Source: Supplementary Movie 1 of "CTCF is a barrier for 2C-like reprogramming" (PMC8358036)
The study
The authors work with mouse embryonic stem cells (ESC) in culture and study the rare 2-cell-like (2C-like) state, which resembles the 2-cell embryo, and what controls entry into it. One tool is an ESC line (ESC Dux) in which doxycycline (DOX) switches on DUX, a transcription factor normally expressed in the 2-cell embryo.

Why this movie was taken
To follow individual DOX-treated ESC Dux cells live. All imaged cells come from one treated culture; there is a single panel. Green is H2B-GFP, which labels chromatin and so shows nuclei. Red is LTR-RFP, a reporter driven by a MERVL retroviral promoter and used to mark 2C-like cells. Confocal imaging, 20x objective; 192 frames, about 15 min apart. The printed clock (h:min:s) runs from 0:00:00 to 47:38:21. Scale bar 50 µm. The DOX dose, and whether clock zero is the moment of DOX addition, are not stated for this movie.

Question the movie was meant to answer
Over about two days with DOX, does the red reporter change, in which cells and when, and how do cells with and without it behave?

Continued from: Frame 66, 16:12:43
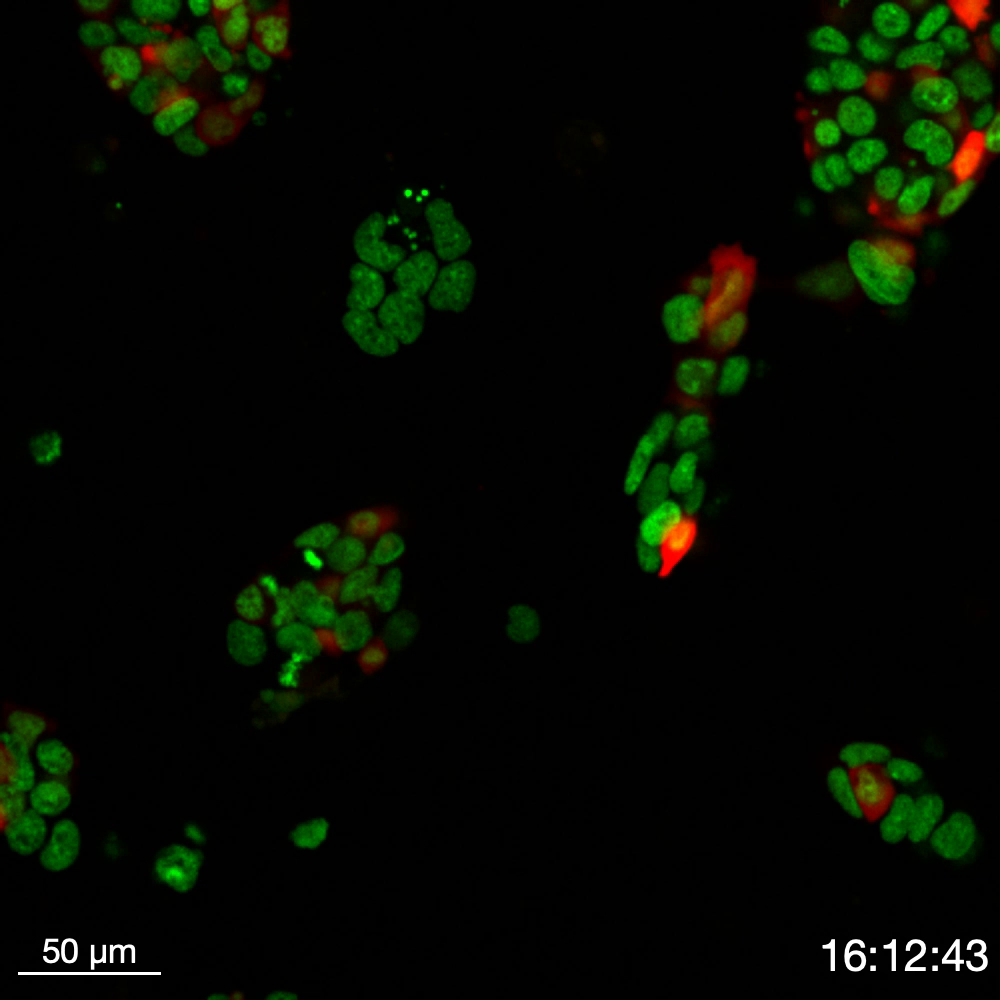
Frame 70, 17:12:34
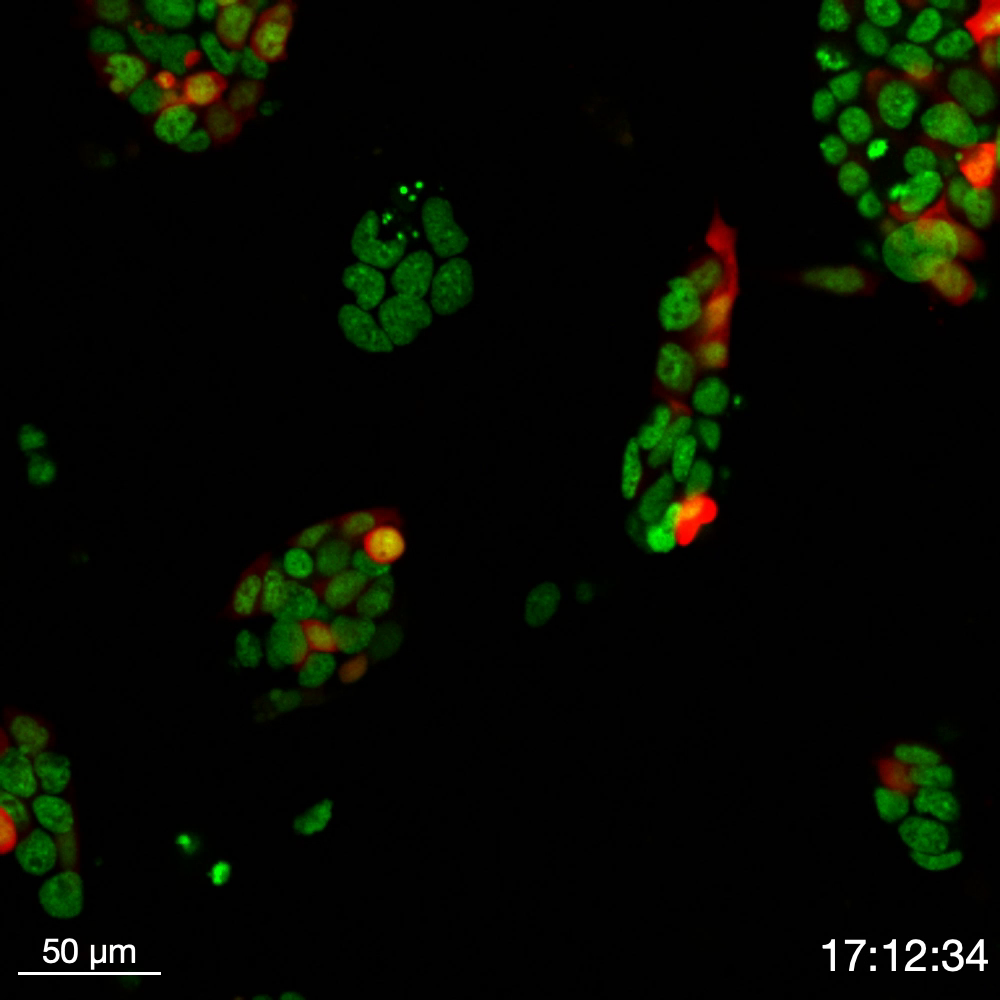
The cell cycle and the DUX response continue side by side, mainly in different cells. In the large colony, a reporter-negative cell gathers its chromosomes into a ragged plate by 16:42 and has separated two chromatin masses by 17:12, a brisk anaphase. The isolated cell far left of the central island also divides, so solitary cells still cycle. The isolated pair fares worse: its two reporter-negative daughters, about six hours old, collapse into dense chromatin masses by 17:12, probably dying. In the central island the positive cell that held a plate now has an interphase nucleus, while another condensed bar comes and goes near the lower left side.

The large-nucleus cell reintegrates at the large colony's margin, where its nucleus loses its wrinkles and rounds out, supporting compression during migration. LTR-RFP strengthens around it, but the trailing weakly positive cell remains a spindle in the gap. The arm's upper positive cell extends a long point, whereas the tip cell withdraws its process and becomes lobed, perhaps by cortical contraction or blebbing.

In the central and upper-left islands, brightly positive rounded cells appear within one frame, too fast for new RFP synthesis; they probably rounded up or entered the focal plane. The seven-nucleus island stays negative.

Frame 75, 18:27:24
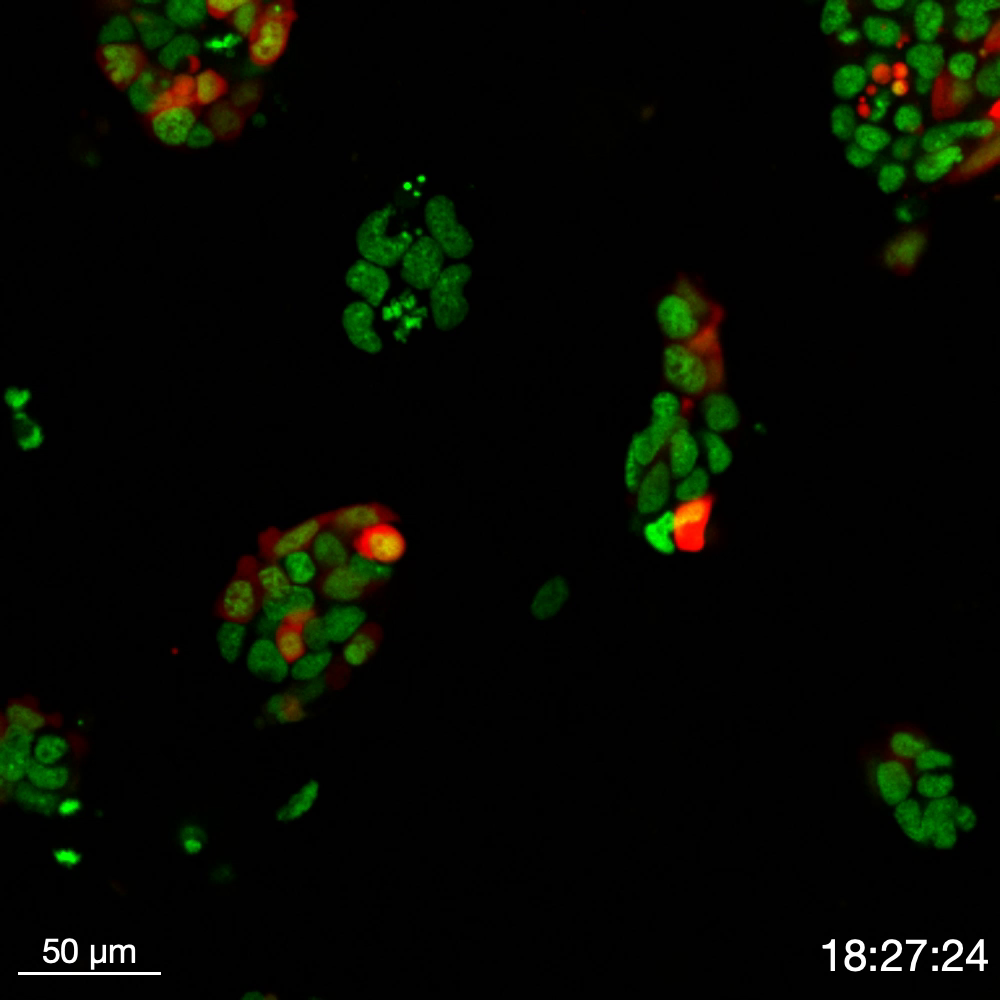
The DUX-treated population keeps dividing while MERVL-active cells remodel and some probably die. In the large colony's interior, one LTR-RFP-positive cell appears to break into rounded bodies from about 17:42, consistent with apoptosis, while reporter-negative neighbours form metaphase plates. The colony also retracts abruptly at about 17:42; the large round nucleus is no longer recognisable, and elongated nuclei line the new margin. The trailing cell is left outside but compacts nearer the colony.

The arm's upper positive cell loses its point between 17:42 and 17:57, briefly becoming knobbly, probably because an attachment releases. The tip cell loses its lobes, making contractile blebbing likelier than death.

In the central island, two positive nuclei lie side by side by about 18:12 where the plate-holding cell had been. It therefore probably completed mitosis with MERVL active, unless the second rose into the plane. In the former four-cell chain, chromatin condenses and separates between 17:27 and 17:57, then smaller nuclei re-form. A bottom-island cell reaches anaphase by 18:27. One nucleus in the still-negative seven-nucleus island suddenly becomes chromatin clumps: prometaphase or death. The far-left daughters develop bright chromatin crescents, so their division may not have ended well. LTR-RFP continues rising around the central island's rim.

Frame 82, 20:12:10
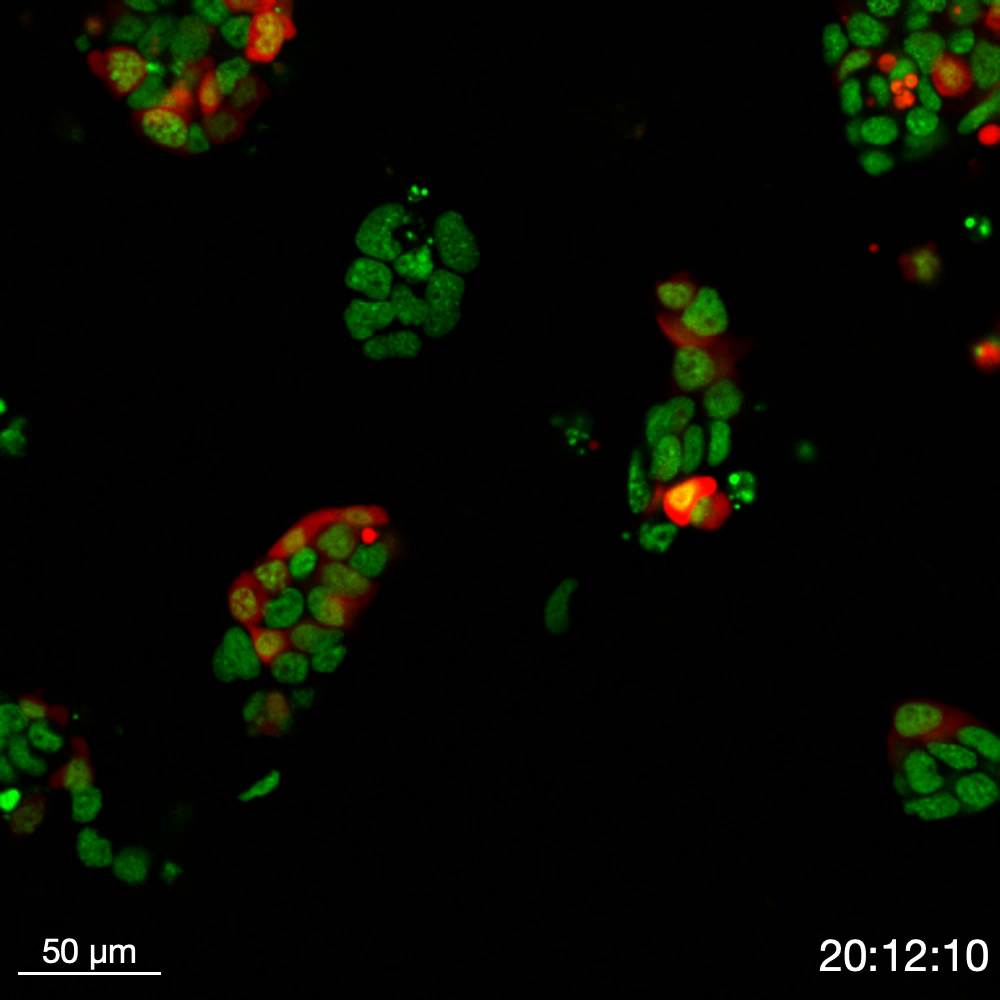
The cell cycle and cell death keep running alongside the DUX response. In the seven-nucleus, reporter-negative island, the clumped chromatin was prometaphase: it separates into two bars by 18:42 and the daughters re-form nuclei by 18:57, so there are now about eight. The bottom island's anaphase chromatin is gone, and interphase nuclei, probably including its daughters, now trail outward.

Beside the arm's RFP-bright tip cell, a negative cell's condensed chromatin breaks into clumps by 18:42. A compact mass lies across the tip at 18:57 and becomes scattered balls by 19:27, consistent with apoptosis; a mitosis that failed first is possible. The far-left daughters' crescents also collapse into irregular clumps, supporting death.

Among MERVL-active cells, the central island's bright rounded cell develops a compact RFP body by 19:27 and only that remains at 20:12, probably death or extrusion. LTR-RFP still deepens around this island's rim and in the former four-cell chain's top cell. The trailing cell rounds up by 18:57 without rejoining the colony.

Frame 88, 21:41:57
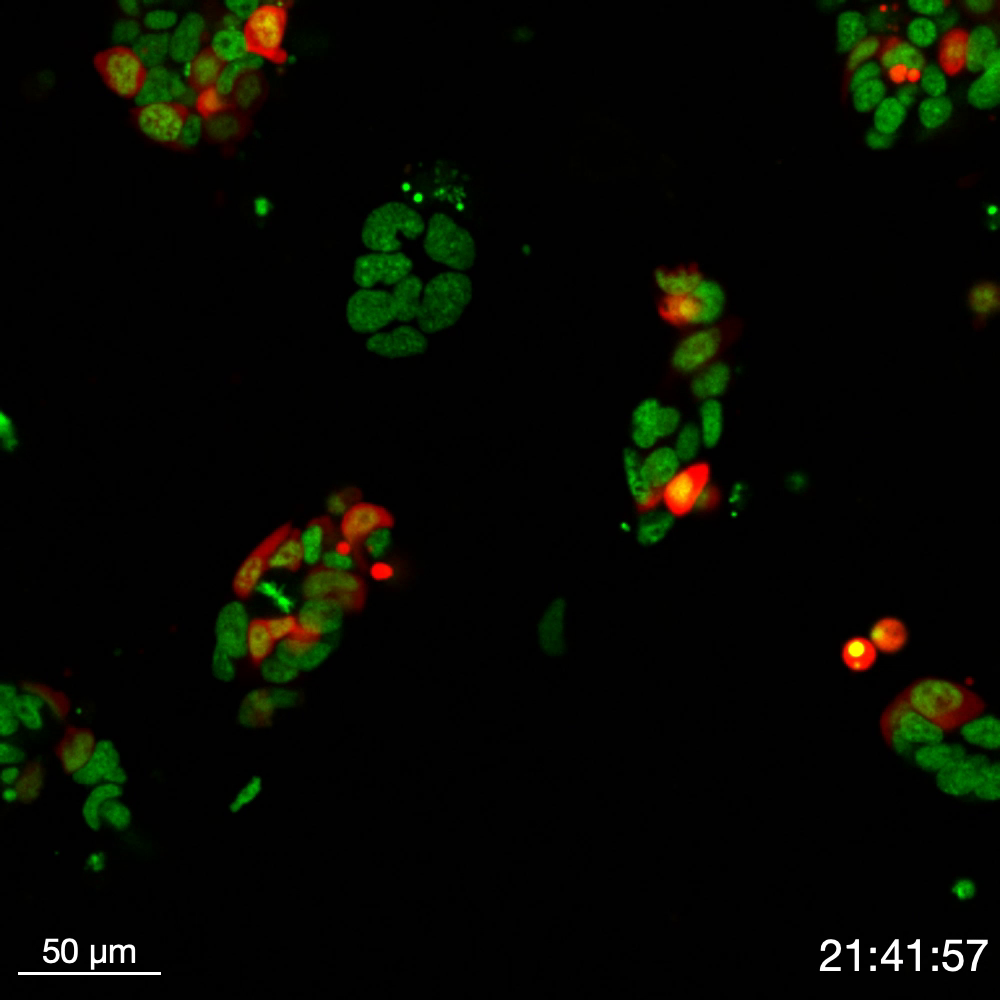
Death is now claiming MERVL-active cells while reporter-negative cells keep dividing. Two rounded LTR-RFP-positive bodies with compact chromatin, typical of apoptosis, drift in by 20:57 and stay beside the former four-cell chain. One is probably the positive cell last seen at the far right edge. Both still hold RFP, so their membranes are probably still intact. A drifting reporter-negative chromatin remnant shows death in that population too.

The eight-nucleus negative island also loses a cell: one nucleus, bright and shrunken at 20:12, has shattered by 20:27, and its fragments are pushed outside by about 21:00 as seven neighbours close in. This is probably the sister of the cell that shattered there at 12:13, both born at about 7 h, so a shared inherited fault is possible.

In the central island, a chromatin plate at 21:12 gives way to smaller nuclei, and another reporter-negative nucleus condenses into a ragged plate by 21:42. A faint positive cell at the rim gives way to a compact RFP body by 21:27, probably by dying, though it may have entered focus. The arm's upper positive cell draws its spread cytoplasm into a compact mass, so contraction may explain its brightening. The bottom island's trailing cells regroup.

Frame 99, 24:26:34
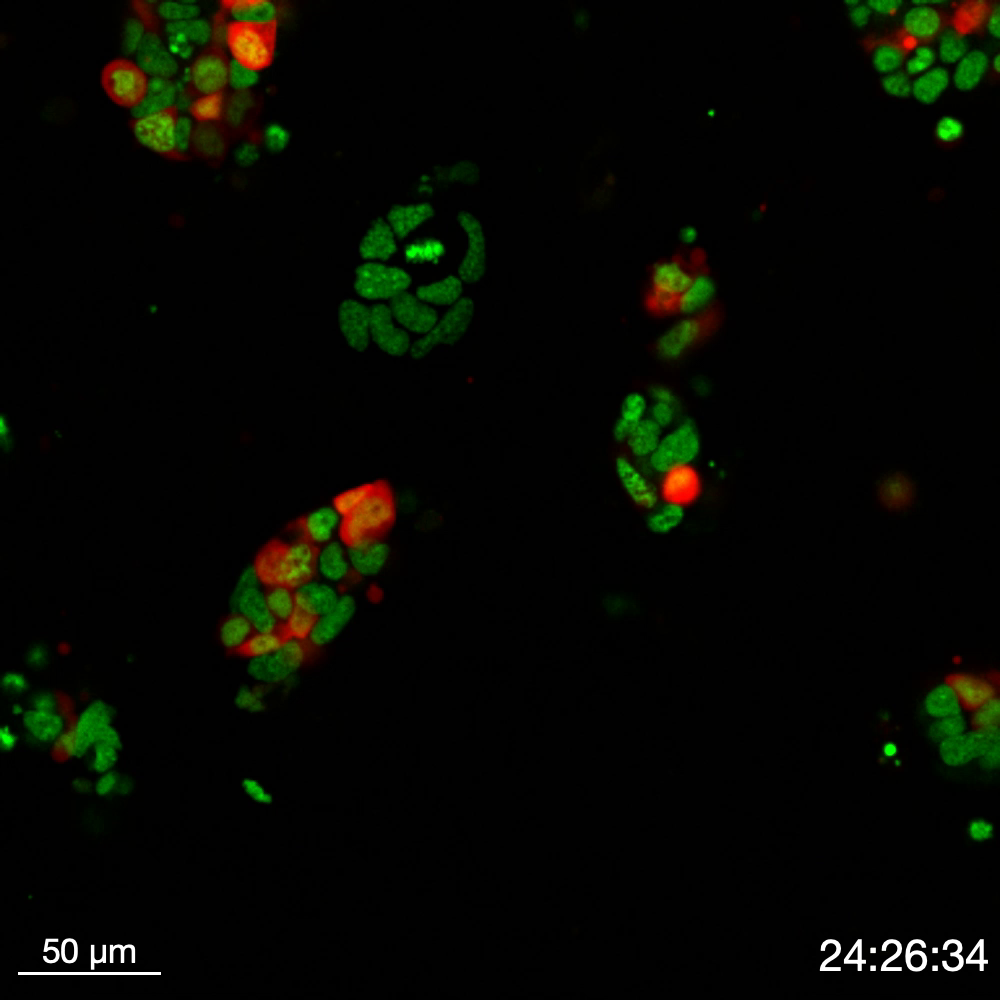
Cells that have not answered DUX at the MERVL promoter keep cycling. The LTR-RFP-negative island enters a burst of mitosis: two nuclei condense by 22:42 and divide, another separates sister chromatids by 23:57, and a fourth forms a metaphase plate at 24:27, leaving about ten cells. This is a second round: followed back to their births between about 1 and 8 h, these four cells and the one that divided at 18:42 took about 16-22 h, at the slow end of the roughly 15-20 h median division times measured in other ESC cultures (PMC9417417). An arm cell also condenses chromosomes at 23:27, and central-island plates give way to interphase nuclei.

One dying MERVL-active cell holds its RFP for about three hours, then loses it within 15 min, leaving a bare chromatin ball at nearly the same spot. That fits late membrane rupture after apoptosis. Its partner leaves view earlier.

The arm separates into two compact groups. Its RFP-bright tip cell repeatedly pushes out a lobe, then becomes a smooth sphere with no distinct nucleus, reopening death as a possibility. RFP-bright cells enlarge their share of the central island's upper rim, though a rounded cell meeting that rim contributes.

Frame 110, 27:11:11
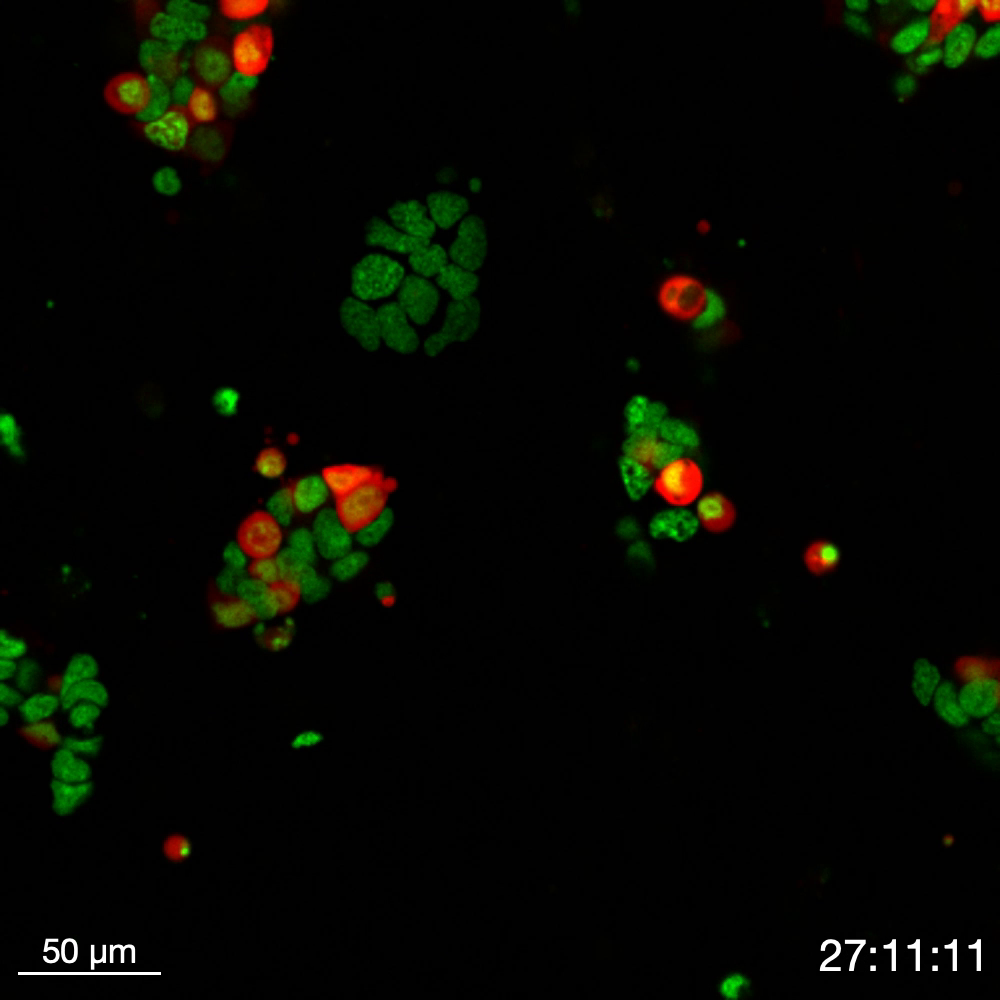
Rounding and death increasingly mark MERVL-active cells, while reporter-negative cells keep completing mitosis. In the central island, a reporter-negative cell condenses ragged chromatin by 25:56, forms a plate by 26:11 and shows only interphase nuclei there by 26:41. The negative island's plate resolves by 24:56, and about 11 interphase nuclei now pack it without detectable LTR-RFP. A lone chromatin bar elsewhere stays condensed throughout. It is what remains of an isolated nucleus that shrank gradually between about 16:30 and 21:00 without forming daughters, so it is more likely a pyknotic remnant than an arrested mitosis.

Several rounded LTR-RFP-positive bodies with compact chromatin appear around the central island and arm, consistent with apoptosis; some sightings may be one drifting body. A weakly positive cell below the central island breaks its chromatin into clumps by 26:41, probably also dying.

Rounding alone is not death, however: a positive cell in the central island and one in the arm's upper group become smooth spheres but keep RFP. The arm's tip cell briefly becomes wedge-shaped and shows H2B-GFP inside again, weakening my suspicion that it died.

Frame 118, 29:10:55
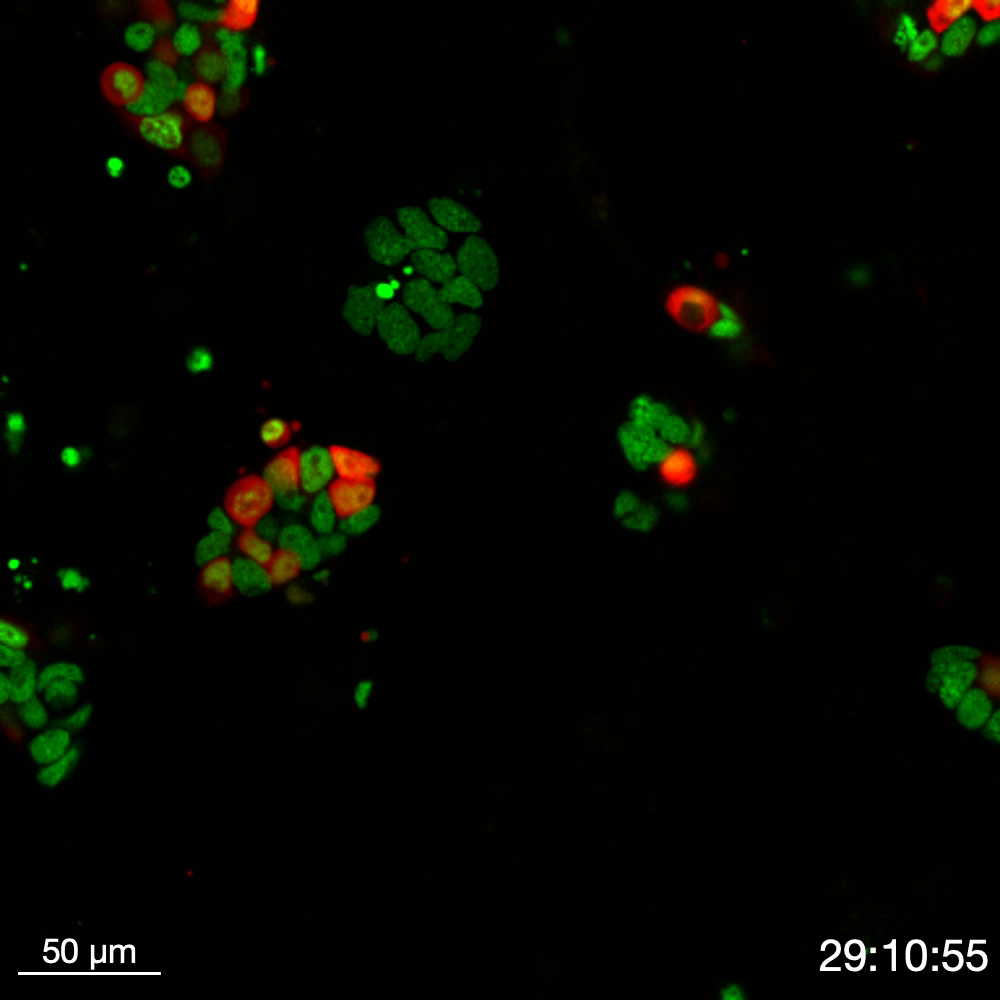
Apoptosis now removes cells with and without MERVL activity. In the reporter-negative island, one nucleus turns round and granular, stays so until about 28:26, then is bright chromatin balls by 28:56. The slow condensation and abrupt fragmentation suggest failed mitotic entry followed by apoptosis, or apoptosis alone; neighbours stay intact and LTR-RFP-negative.

An RFP-positive body with compact chromatin drifts away steadily from the arm, as a detached dying cell would. Above the central island, a positive cell's chromatin shrinks into a bright ball, probably pyknosis. The arm's tip cell also shrinks into a dense RFP sphere without a distinct nucleus, reviving suspicion of death, although focus could contribute. The central island's rounded positive cell keeps a structured nucleus, but the one in the upper arm group is harder to call: its RFP forms a shell around a dim cavity, its faint H2B-GFP is pushed into a cap on one side, and its negative neighbour's nucleus bends into a crescent against it. A swelling vacuole or engulfment by that neighbour could do this; both are guesses.

DUX-driven activation still recruits cells: LTR-RFP rises beside the central island's bright rim and in lower cells. In the upper-left island, negative chromatin condenses around 27:56-28:11, and compact round nuclei follow, probably daughters.

